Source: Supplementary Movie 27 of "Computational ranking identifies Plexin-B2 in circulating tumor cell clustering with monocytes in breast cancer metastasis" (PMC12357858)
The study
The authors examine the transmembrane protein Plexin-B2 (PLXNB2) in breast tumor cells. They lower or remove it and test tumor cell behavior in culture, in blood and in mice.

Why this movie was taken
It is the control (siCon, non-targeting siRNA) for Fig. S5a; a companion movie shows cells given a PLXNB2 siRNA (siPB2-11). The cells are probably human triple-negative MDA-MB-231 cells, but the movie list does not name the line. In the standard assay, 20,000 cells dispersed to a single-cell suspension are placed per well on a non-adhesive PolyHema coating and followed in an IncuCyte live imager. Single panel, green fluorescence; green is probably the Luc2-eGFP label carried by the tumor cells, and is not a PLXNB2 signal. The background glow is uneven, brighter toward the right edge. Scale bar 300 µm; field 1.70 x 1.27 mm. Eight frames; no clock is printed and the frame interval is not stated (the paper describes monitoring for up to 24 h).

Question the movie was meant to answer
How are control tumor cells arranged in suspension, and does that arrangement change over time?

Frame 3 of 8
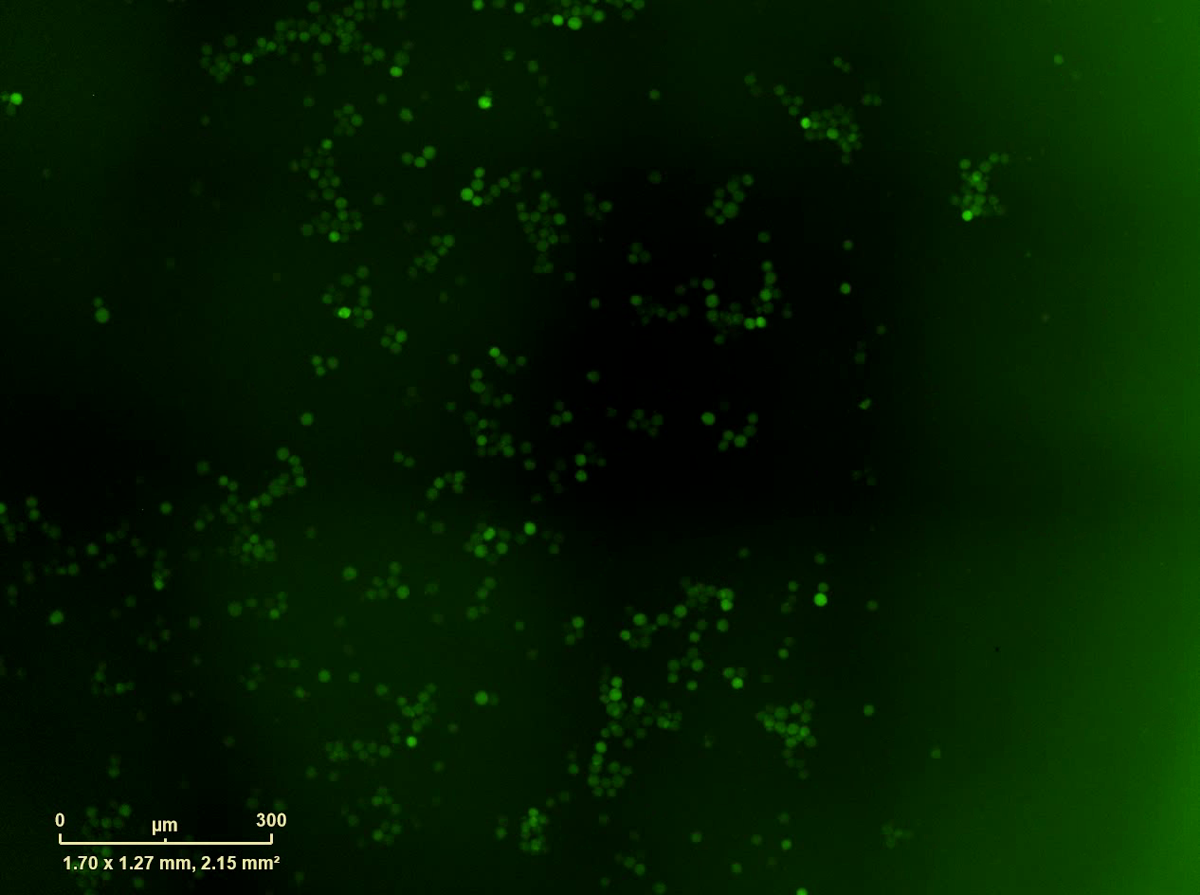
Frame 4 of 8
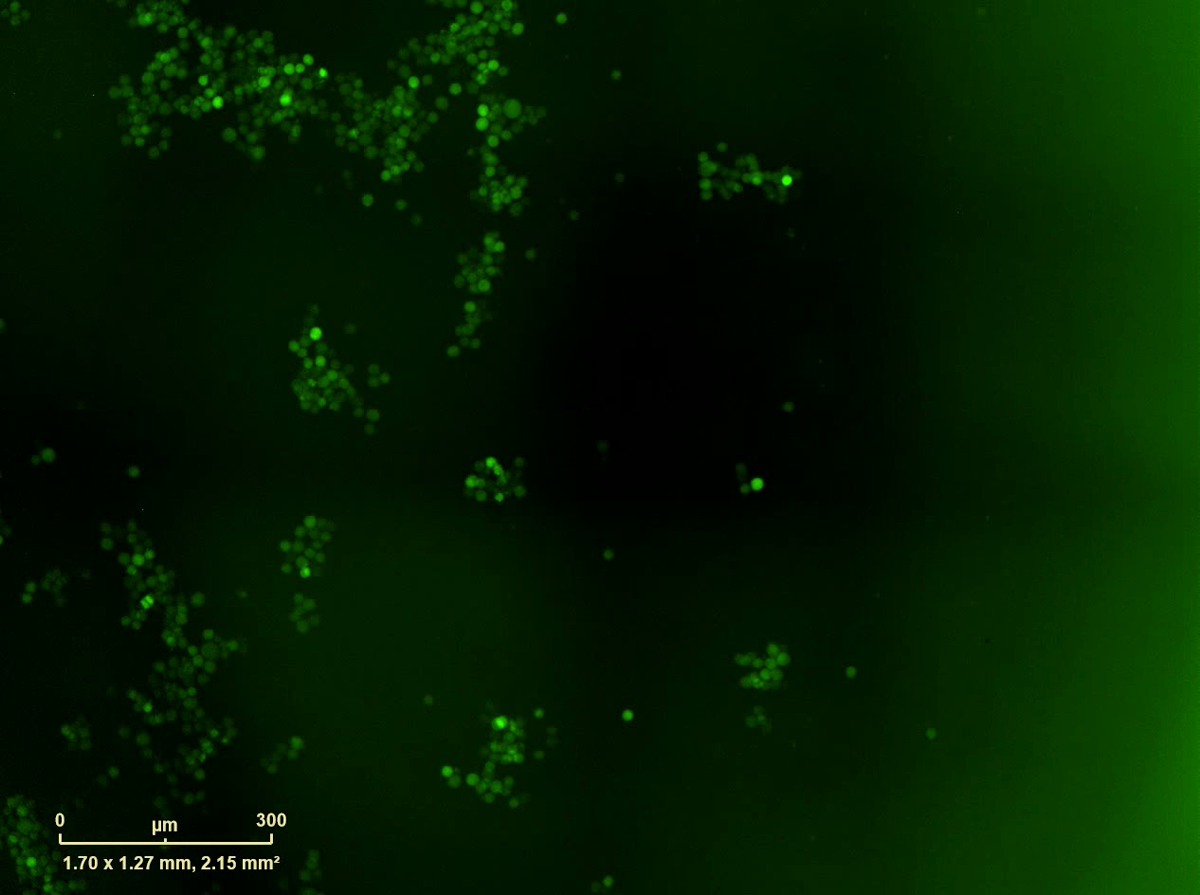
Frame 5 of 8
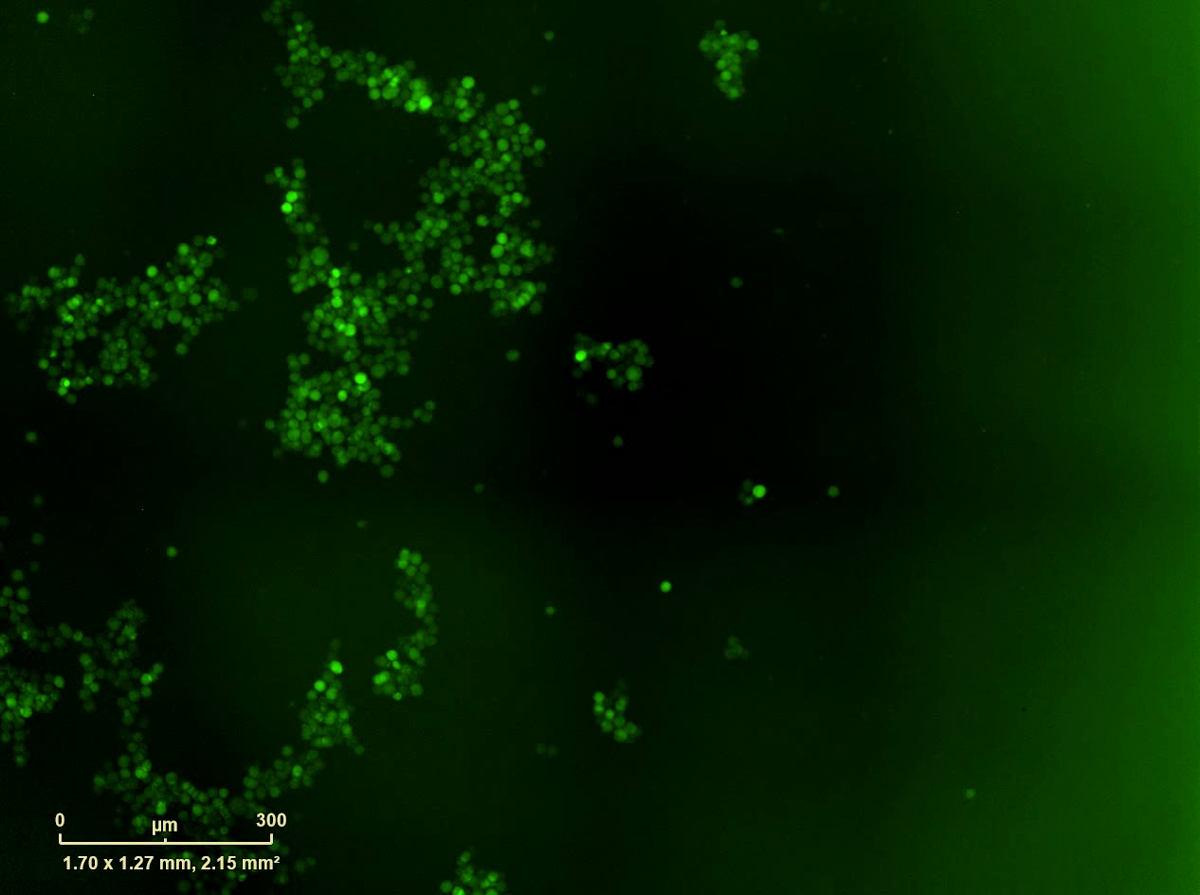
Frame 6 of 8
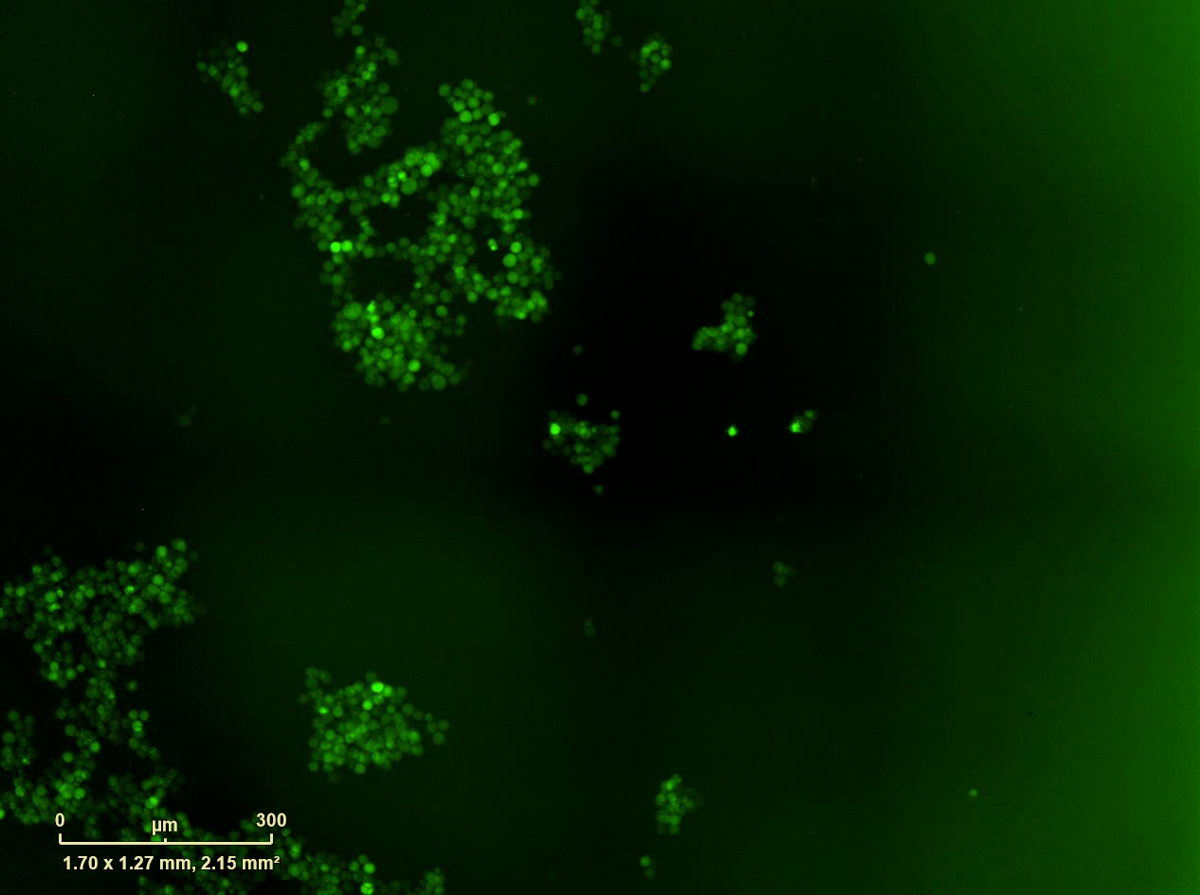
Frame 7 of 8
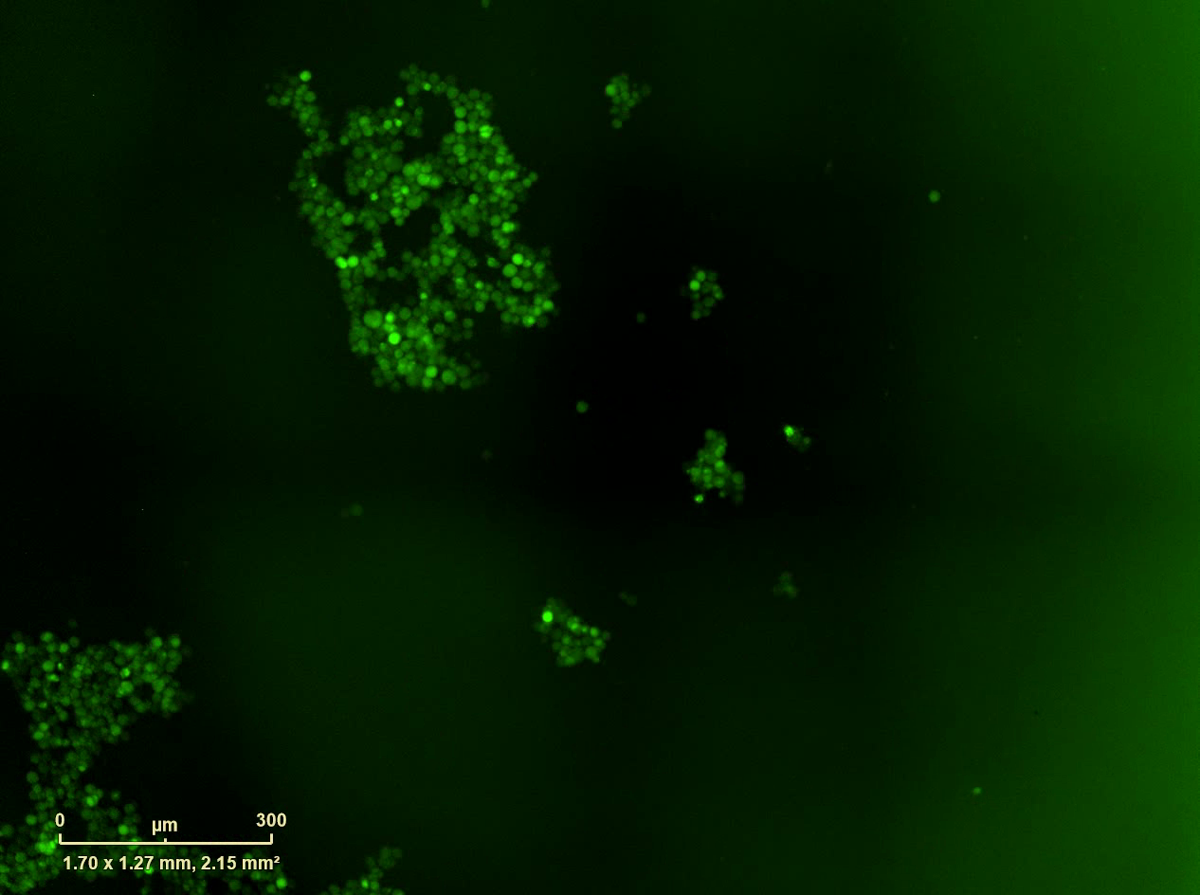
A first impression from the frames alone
A large lobe splits off at a narrow neck while an even thinner side arm survives the trip. Seen: a lobe of about a hundred cells is joined to the main aggregate in frame 5, and an island with matching bright cells, corner tab and thin side arm lies about 440 µm away in frame 6. Inference: cell contacts carry load, and failure depends on where force concentrates, since the neck parts but a free arm one or two cells wide does not. Control clusters can therefore fragment as well as grow, so final cluster size may reflect a balance of joining and breaking. A PLXNB2 loss phenotype could then come from more breakage rather than less joining.

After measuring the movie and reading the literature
A cell clump parts from a larger mass
In one dish of floating control breast cancer cells, one clump touching a larger mass in one image lies about 440 micrometres away in the next with most of its cell pattern kept, but the images cannot show whether the two were ever stuck together.

Three tests the stronger claim needs are missing or went against it. Whether the clump was bonded to the main mass cannot be tested: contact is seen in one frame, in projection. That the thin arm was carried unchanged is not supported: its best match lies 19 px and about 70 degrees from the rigid prediction, and the lobe's lower right quarter fails. A repeat was not found in five other movies, where the search was weak.

What is seen is one event. Control tumour cells gather from scattered singles into rafts. In frame 5 a raft touches the lower end of the largest aggregate; in frame 6 a raft of similar area (18,575 and 18,041 um2) lies about 441 um lower. It is very probably the same raft. Its texture matches the island best in the whole of frame 6 (r=0.476); 0 of 100 control patches and neither mirror image match the island as well, and three of four quarters agree within 4.4 px. The background did not shift. Some measures disagree: point matching was uninformative, the right half alone matched elsewhere, and landmarks give a different rotation, so the raft probably deformed.

The junction is several cells wide with a dip in brightness, so 'narrow neck' is only partly right. I could not trace the raft earlier or later. Frames are probably two hours apart, an inference from the plotted points and a similar assay. The simplest account, inferred, is passive drift separating a young or merely touching junction; clumps moved by different amounts, though that motion map is incomplete. Force concentration is untested.

The source paper plots cluster area and number (Fig. 3, Fig. S5) and, in the passages searched, does not discuss breakage. Knockdown gives smaller and fewer clusters, which does not favour breakage into countable pieces, although shedding of single cells is not excluded.

Splitting of MDA-MB-231 clusters under imposed flow is published, and a flush assay already scores cohesion apart from aggregation. What is left is a single case without imposed flow, adhesion unproven: a caution that area in this assay may be a net measure, and a reason to image every few minutes.

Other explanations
1) Island came from outside the field or from local pieces (triangle and curved arm). For: they lay close by and were not traced. Against: scores 0.364 and 0.322 against 0.476, 0 of 100 patches matching as well and three quarters agreeing. About 5%.
2) Lobe only lay beside the body, unbonded or barely bonded. For: brightness dip at the junction, one frame of contact, no traced history, large drift. Against: contact spans several cells. About 60%.
3) Bonded junction ruptured. For: the lobe held together while parting from the body. Against: no adhesion or force readout. About 40%.
4) Splice, stage shift or display artefact. Against: 0.25 px background shift. Under 1%.
5) PLXNB2 loss acts by more breakage. Untested here. Against: knockdown lowers both cluster area and cluster number in Fig. S5a,n, whereas breakage into countable pieces would raise number; shedding of single cells stays possible. About 10%.

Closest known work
NEAREST, opened: PMC13197843: MDA-MB-231 clusters imaged splitting into smaller clusters and single cells at capillary bifurcations. Same: tumour clusters split, probably same line. Differs: imposed constriction and flow, small clusters. Left as new: one possible parting of a larger clump without imposed flow, adhesion unproven.
PMC7808575 (opened): MDA-MB-231 clusters disaggregate more with higher wall shear; static non-adhesive control.
PMC7847029 (opened): MCF-7 flush assay scores cohesion separately from aggregation, close to the follow-up proposed.
PMC8358026 (opened): same type of Poly-HEMA IncuCyte assay with MDA-MB-231, imaged every 2 h; cluster size.
PMC5814572 (abstract only): joining and breaking rates set cluster size in active colloids. PMC12881594 (abstract only): hyaluronan-CD44 clustering in TNBC.

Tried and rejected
Point-set matching: no discrimination from the mirror image. Tracing the lobe to frame 4 and the island to frame 7: failed. Frame-4 clump as source of frame 5's triangle, by eye: not supported (0.327). Arm as rigidly carried: not supported. Rounded clump new in MOESM14 frame 9: no source found in frame 8 (0.366), but the positive control failed too. First correlation run gave no output. Not possible: counting splitting events per condition at this frame spacing; testing adhesion from one frame of contact.

